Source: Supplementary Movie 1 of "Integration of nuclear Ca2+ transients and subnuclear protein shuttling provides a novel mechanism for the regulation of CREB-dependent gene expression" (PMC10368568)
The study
Jacob carries signals from NMDA receptors to the nucleus, where it can bind LaminB1 at the nuclear lamina. The authors use live imaging, calcium indicators and proximity ligation assays in rat hippocampal neurons to study where Jacob sits inside the nucleus.

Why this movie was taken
It is a FRAP (fluorescence recovery after photobleaching) test of Jacob at the nuclear envelope. A cultured rat hippocampal neuron, transfected one day earlier with full-length Jacob fused to GFP, is filmed live at 37 °C in one confocal plane. Two bar-shaped zones across the nuclear envelope are bleached with a full-power 488 nm laser. No drug or stimulation is mentioned. The only signal is Jacob-GFP; the colour bar at right has no values, but presumably runs from black (low) through orange and yellow to white (high). Printed times run from -5 s to 20 s; zero is presumably the bleach. Imaging before and after bleaching was at 1 frame per second. The scale bar is unlabelled, probably 10 µm as in the matching figure.

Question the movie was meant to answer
Does Jacob-GFP fluorescence in the bleached zones change after bleaching, and if so, over what time?

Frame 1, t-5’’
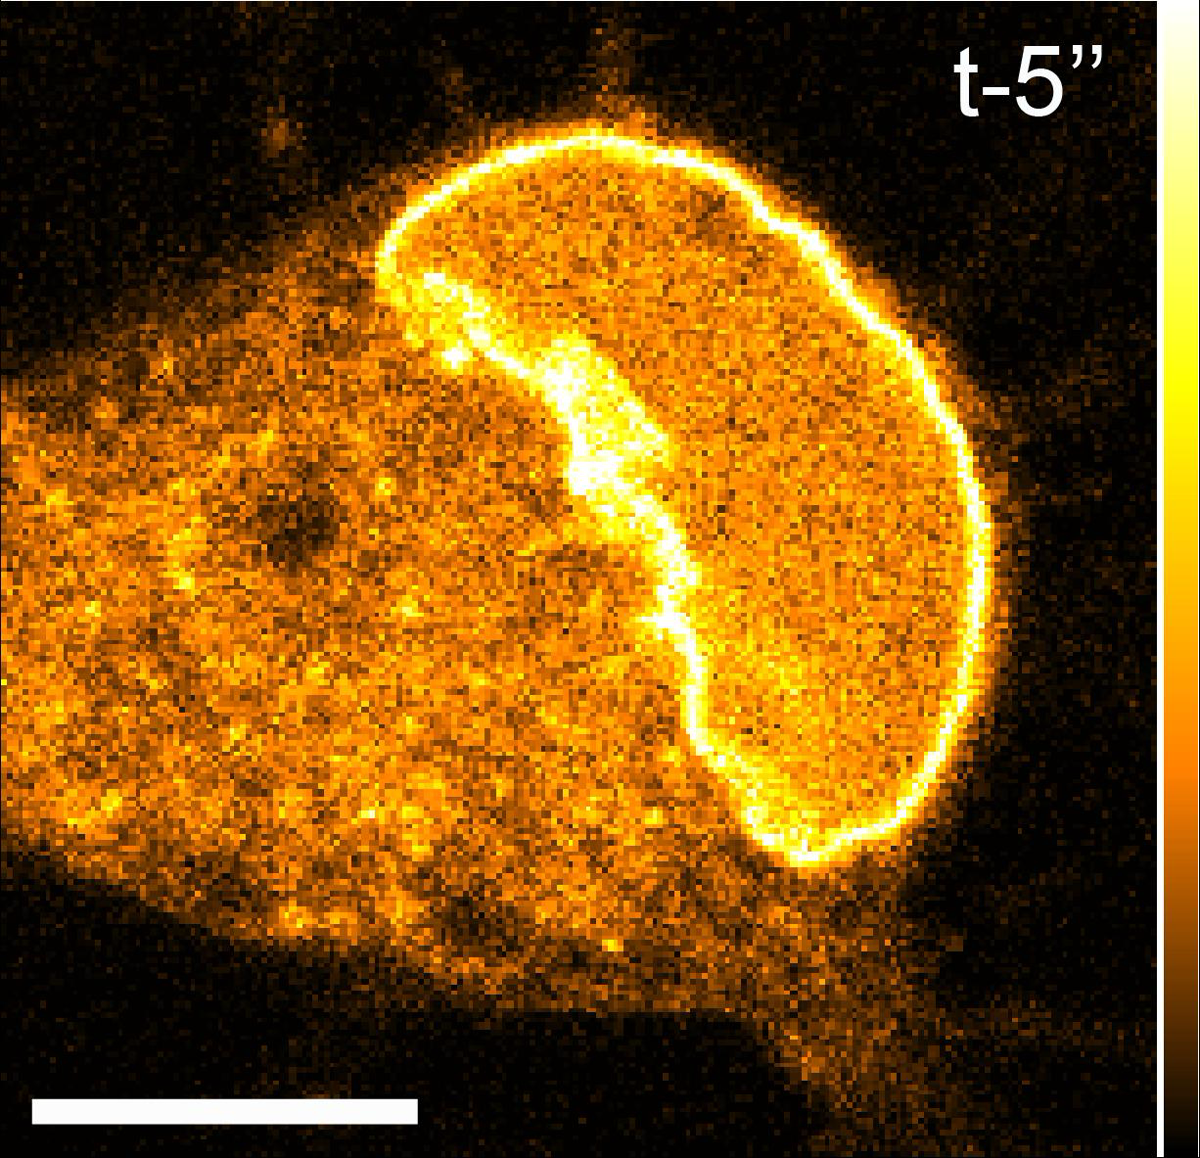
In this hippocampal neuron, Jacob-GFP is spread through the cell body and nucleus but is most concentrated at the nuclear edge, where it forms a thin, nearly continuous rim. Other work shows that Jacob binds importin-α, enters the nucleus after NMDA receptor activation and influences CREB-dependent transcription (PMC8662305). Immunogold electron microscopy placed endogenous Jacob mainly on the inner nuclear membrane, and purified Jacob binds LaminB1, part of the meshwork lining it (PMC7802242). That binding could hold Jacob at this rim, although confocal imaging alone cannot separate inner from outer membrane.

The neuron is in its pre-bleach state, with no stimulation mentioned. The nucleus sits at one side of the soma, and its cytoplasm-facing side is indented. There the rim thickens into bright patches, probably envelope folds cut obliquely, though local Jacob accumulation is possible. The nucleoplasm holds a dimmer pool, even except beside one end of the indented side, where it is about a quarter brighter. The cytoplasm holds a grainier pool with dark gaps, probably organelles that exclude the protein. Overexpression may enlarge all these pools.

A still image cannot tell whether the rim is a fixed deposit or molecules constantly binding and leaving. Bleaching destroys fluorescence but should leave Jacob in place, so recovery would require unbleached molecules to arrive from the nucleoplasm, neighbouring rim or cytoplasm. Lamins themselves exchange very slowly in other cells, with half-times of hours (PMC539277), so fast recovery would argue for transient Jacob binding.

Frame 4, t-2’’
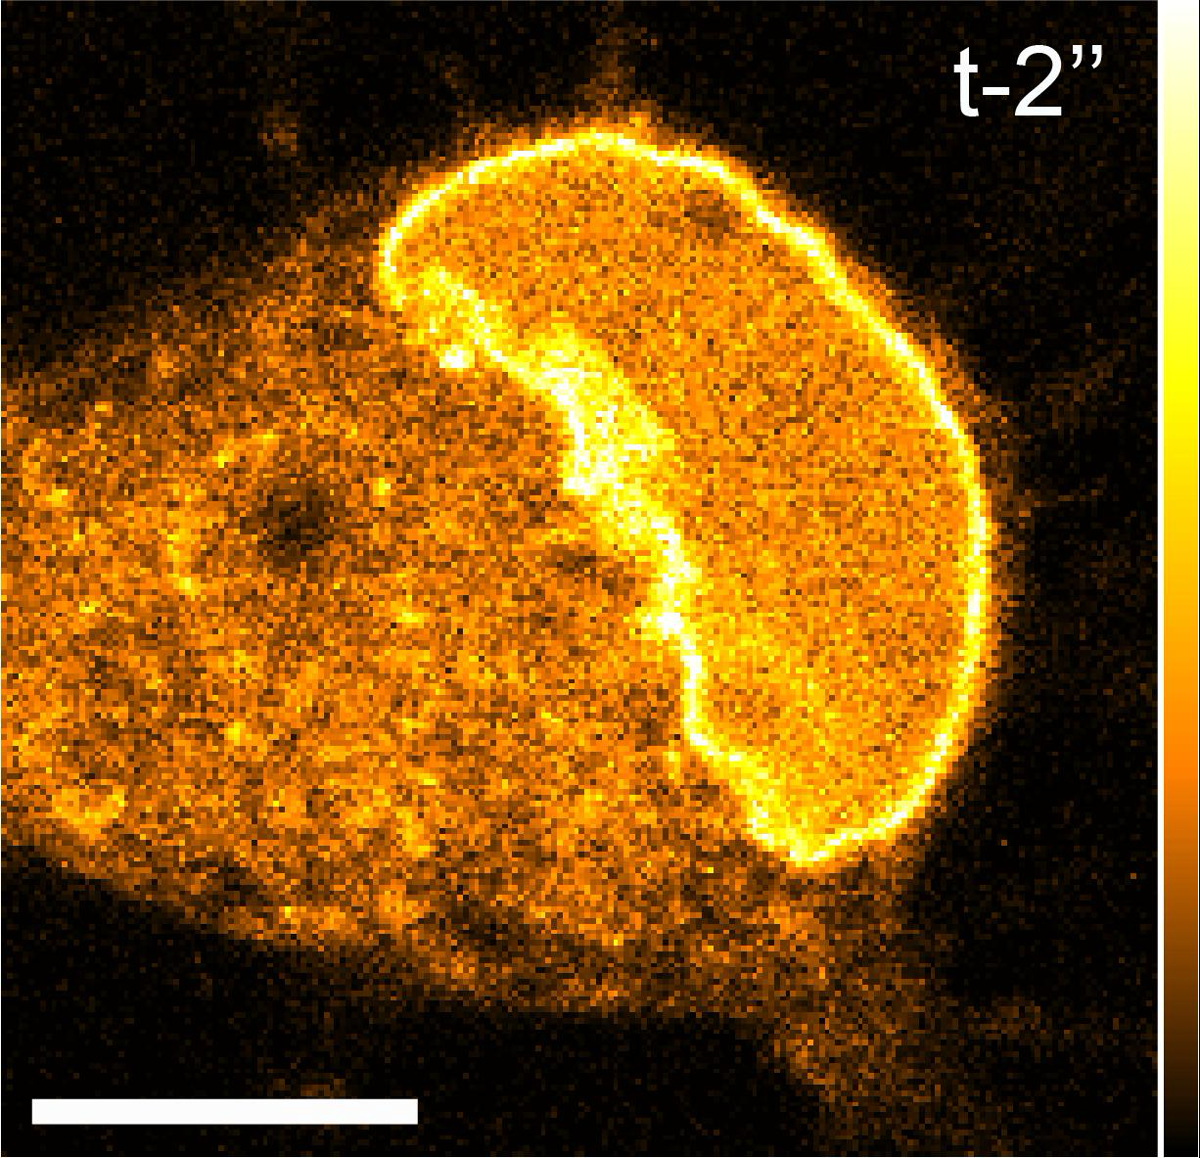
Jacob-GFP keeps the same distribution over these three seconds: the rim, the thick patches on the indented side of the nucleus, the nucleoplasmic pool and the grainy cytoplasmic pool all stay in place. This is what a steady state looks like, but it does not mean the molecules are still. If Jacob binds and leaves the lamina at equal rates, the rim would look just as constant as a fixed deposit.

In the cytoplasm, the large dark gap and the curved bright streaks beside it also persist, so they are real structures rather than noise, probably an organelle that excludes Jacob and Jacob-rich material near it. Finer grains flicker too much to follow.

The rim looks slightly dimmer than at the start, more clearly than the nucleoplasm. Slight bleaching by imaging or a small focus shift is likelier than Jacob leaving the envelope, so any recovery should be judged against unbleached rim.

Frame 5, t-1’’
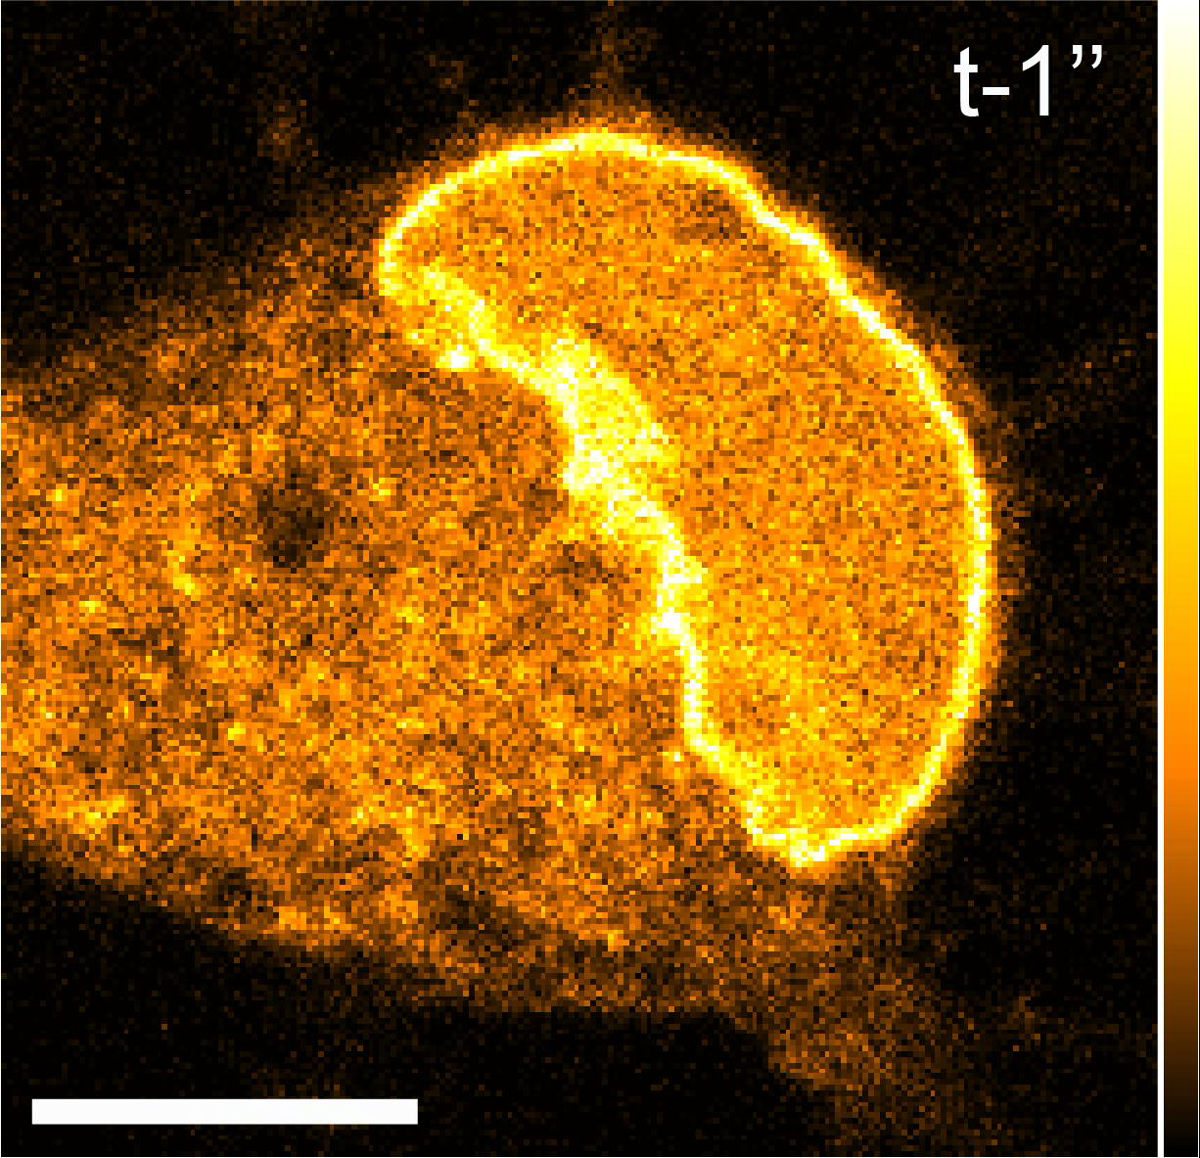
Jacob-GFP holds its steady state up to what should be the last image before the bleach. The rim, the thick patches on the indented side of the nucleus and the nucleoplasmic pool keep their places. The rim shows no clear further dimming, so there is no sign of Jacob steadily leaving the envelope. Binding and release could still be going on in balance, and only the bleach can reveal it.

In the cytoplasm, the dark gap stays put, and a few of the brighter grains, such as one beside it, can be matched across this second, so they are probably small Jacob-rich structures and not just noise. The curved streaks beside the gap also remain; the arm above it looks fainter now, but by no more than the flicker of the surrounding cytoplasm, so no organelle movement or loss of Jacob need be invoked.

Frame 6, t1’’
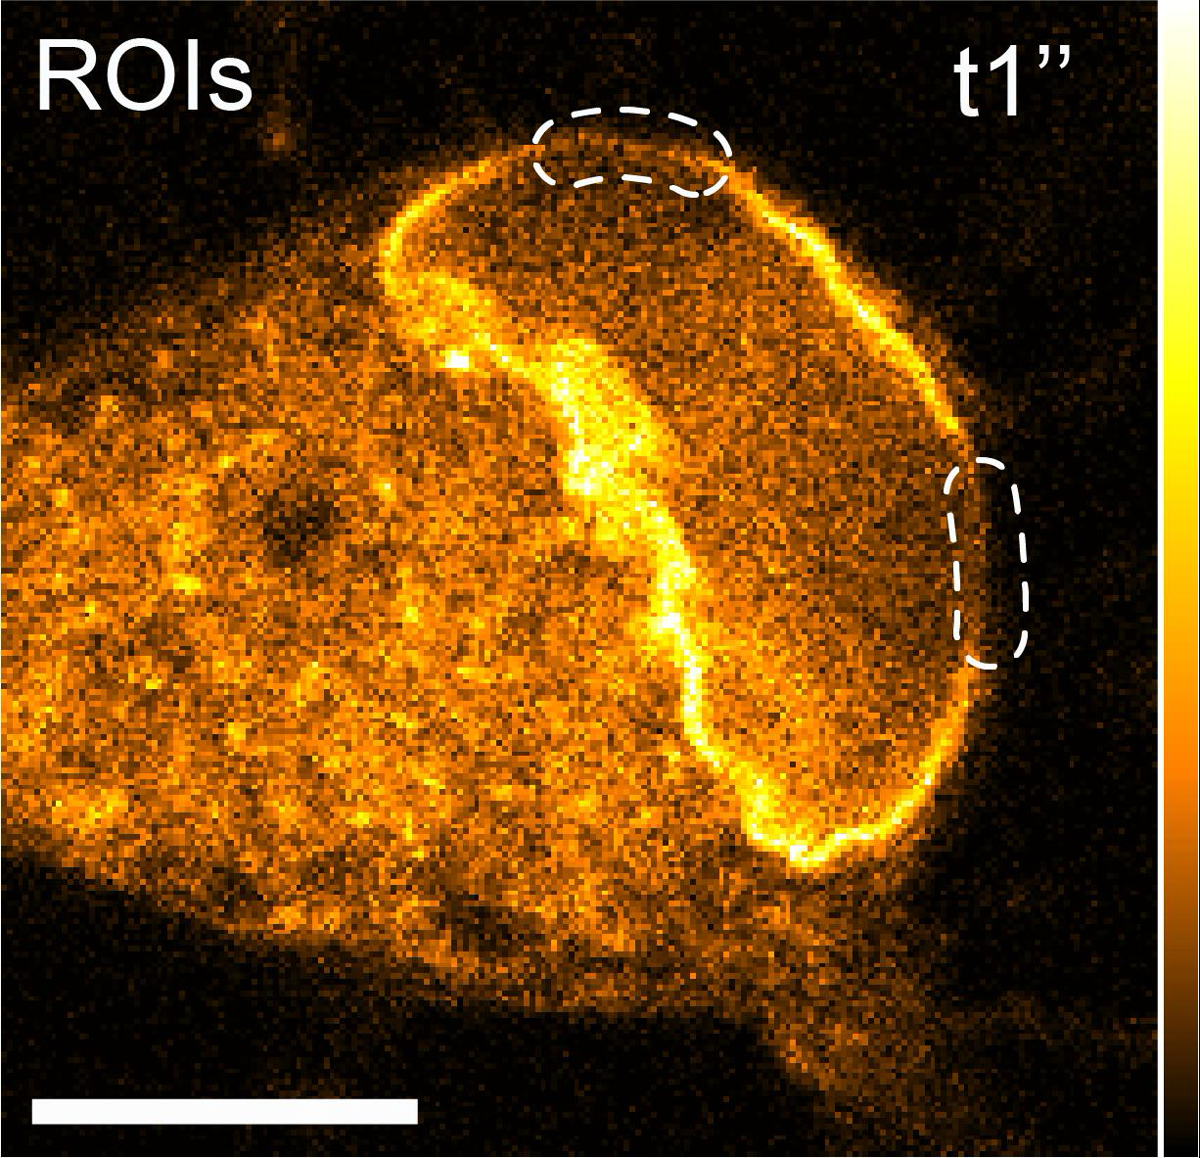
The laser has erased most Jacob-GFP fluorescence in the two outlined stretches of envelope, leaving a faint trace of rim at a little over a fifth of its earlier brightness. Jacob itself should still be there, now dark. The nucleus keeps its outline, so the envelope shows no obvious damage.

The nucleoplasmic pool has also dimmed far beyond the zones: to less than half beside them and about two thirds in the middle of the nucleus, but only to about four fifths near the far end of the indented side. The cytoplasm has hardly changed. Imaging alone would have faded both. More likely, nucleoplasmic Jacob moves freely enough that many molecules passed through the beam or mixed with darkened ones before this image, while exchange with the cytoplasm is slower. The gradient shows that mixing across the nucleus is not finished. Stray laser light near the zones could add to it.

The rim between and beside the zones is dimmer too, from stray light or from bound Jacob already swapping with darkened nucleoplasmic molecules. It is therefore an imperfect reference, and a depleted nucleoplasm will limit how far the zones can recover.

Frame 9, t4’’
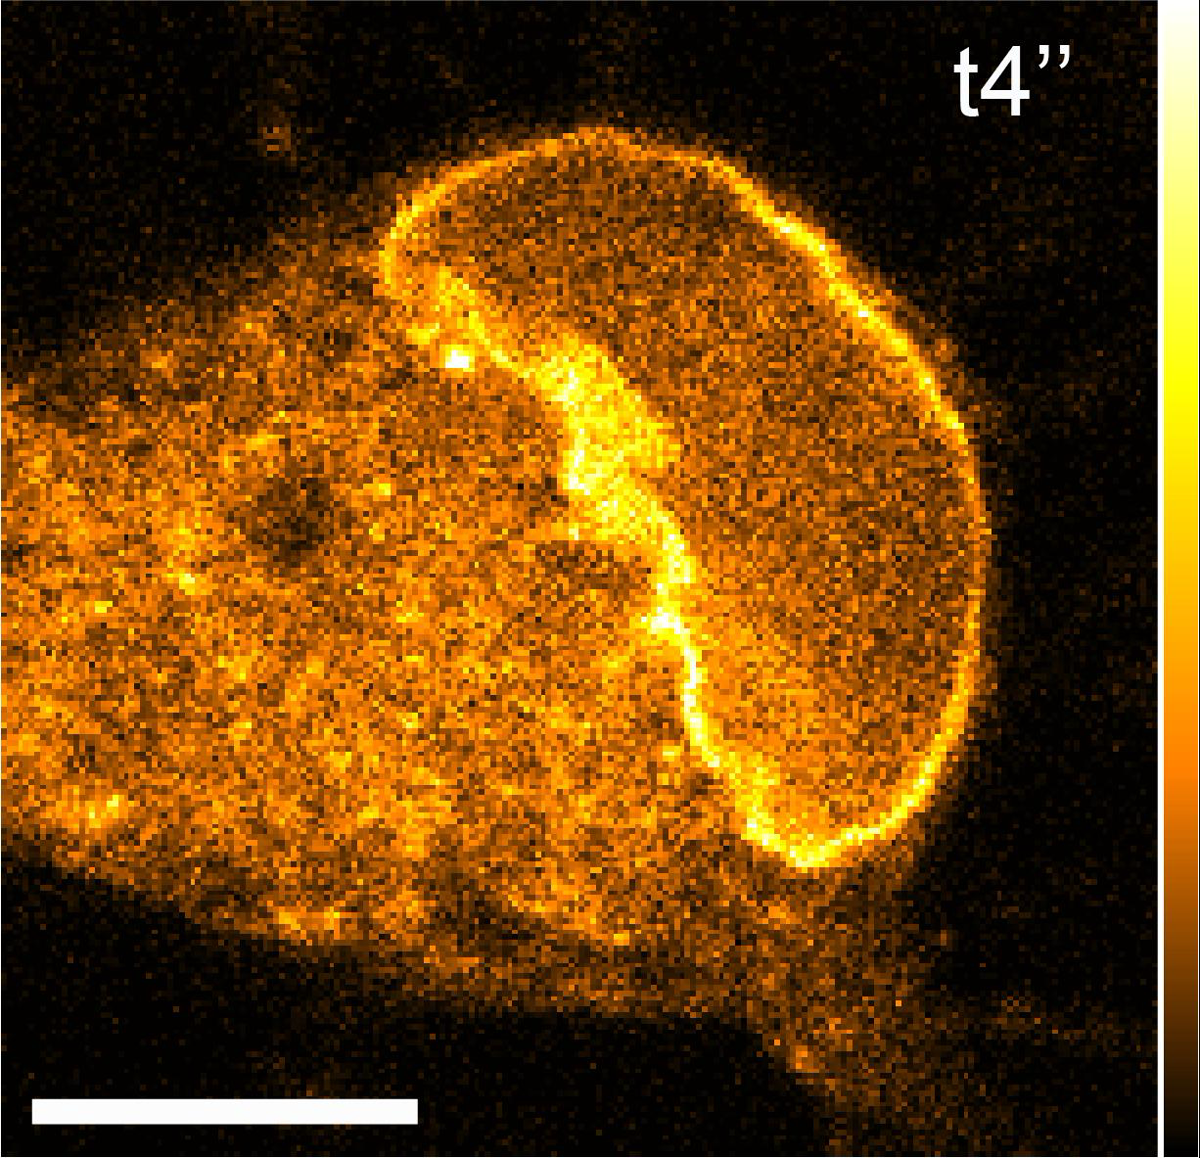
Jacob is exchanging at the envelope within seconds: a thin, continuous rim has returned across both bleached zones. It is already faint but clear at t2'' and by t4'' reaches nearly two fifths of its original brightness, against about seven tenths in the envelope between the zones. The rim comes back along the full length of each zone: the dim stretches grow shallower without becoming narrower, so no front is creeping in from the ends. Most replacements therefore probably bind from the adjacent nucleoplasm, although sliding along the envelope may help near the zone edges.

The unbleached rim between the zones has dimmed somewhat, as expected if its fluorescent Jacob leaves and darkened molecules take its place. GFP reverting from a temporary dark state could add to the early recovery, but would not explain this loss.

The nucleoplasm beside the zones is brightening, yet a gradient remains, so Jacob is still mixing across the nucleus. Transient binding inside the nucleus may slow it.

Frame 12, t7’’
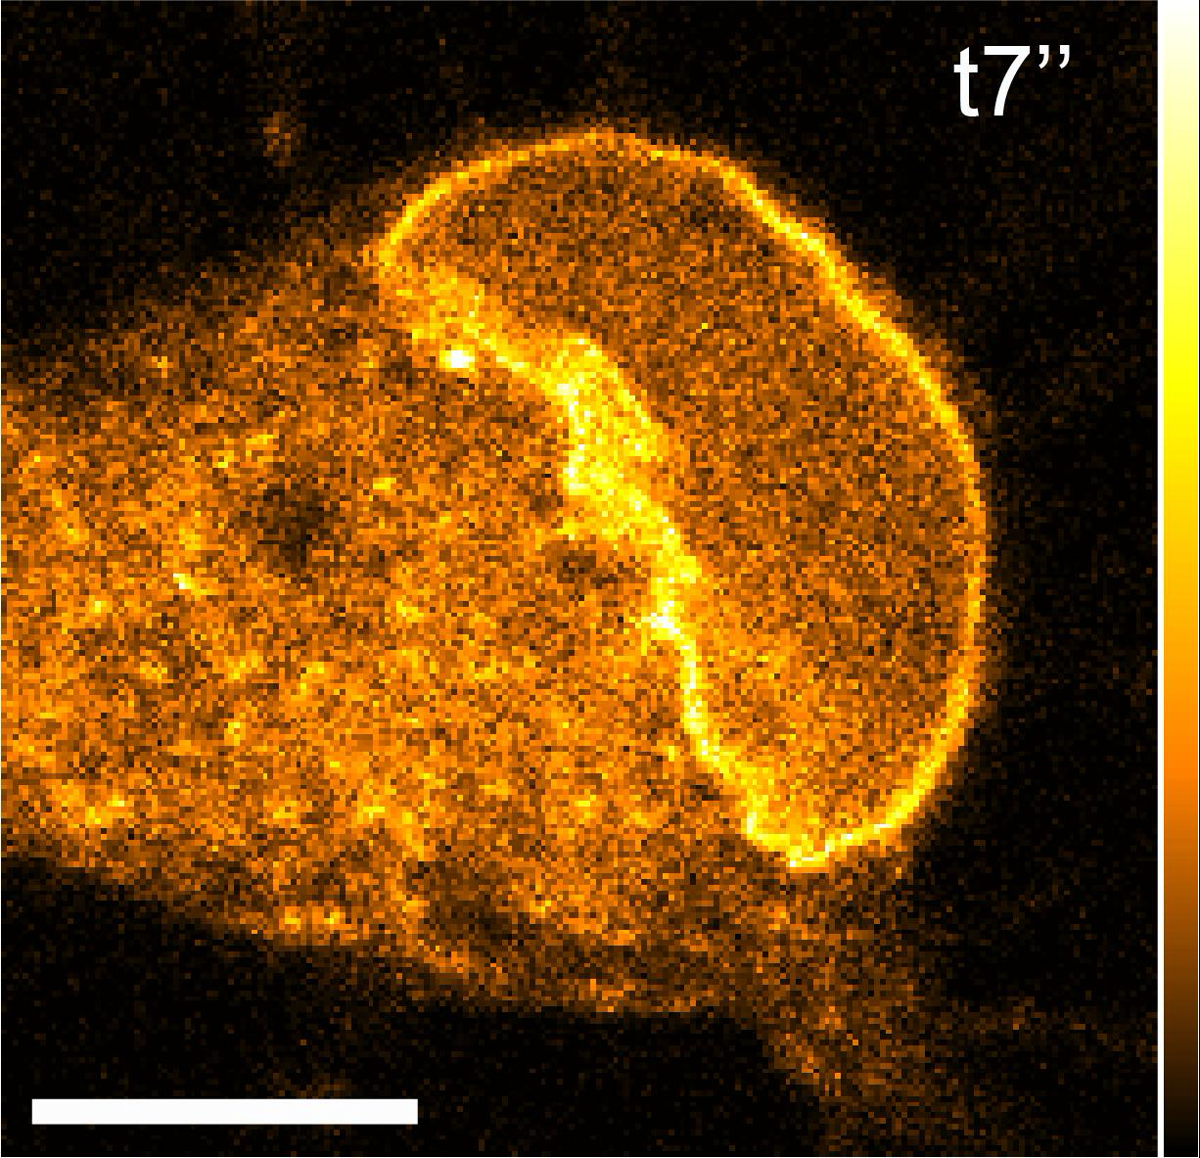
Jacob keeps exchanging at the envelope, and the bleached stretches of rim are gaining on the unbleached ones. From t4'' to t7'' both zones climb from nearly two fifths to about 45% of their original brightness, roughly half the pace of the first three seconds, so the fastest phase of recovery seems to be over. The zones remain visibly dimmer than the envelope between them, which stays near 70%, although their edges shade gradually into it.

In this interval the gap closes mainly from the bleached side: the rim between the zones and the thick patches on the indented side hardly change. The gain therefore comes from fluorescent Jacob arriving in the zones, not from general fading.

The nucleoplasm beside the zones brightens a little further but is still short of the middle of the nucleus. It is brightest near the far end of the indented side, which was already so before the bleach. Jacob is therefore still redistributing across the nucleus, so supply from the nucleoplasm, as well as binding and release at the rim, may set the pace of recovery.

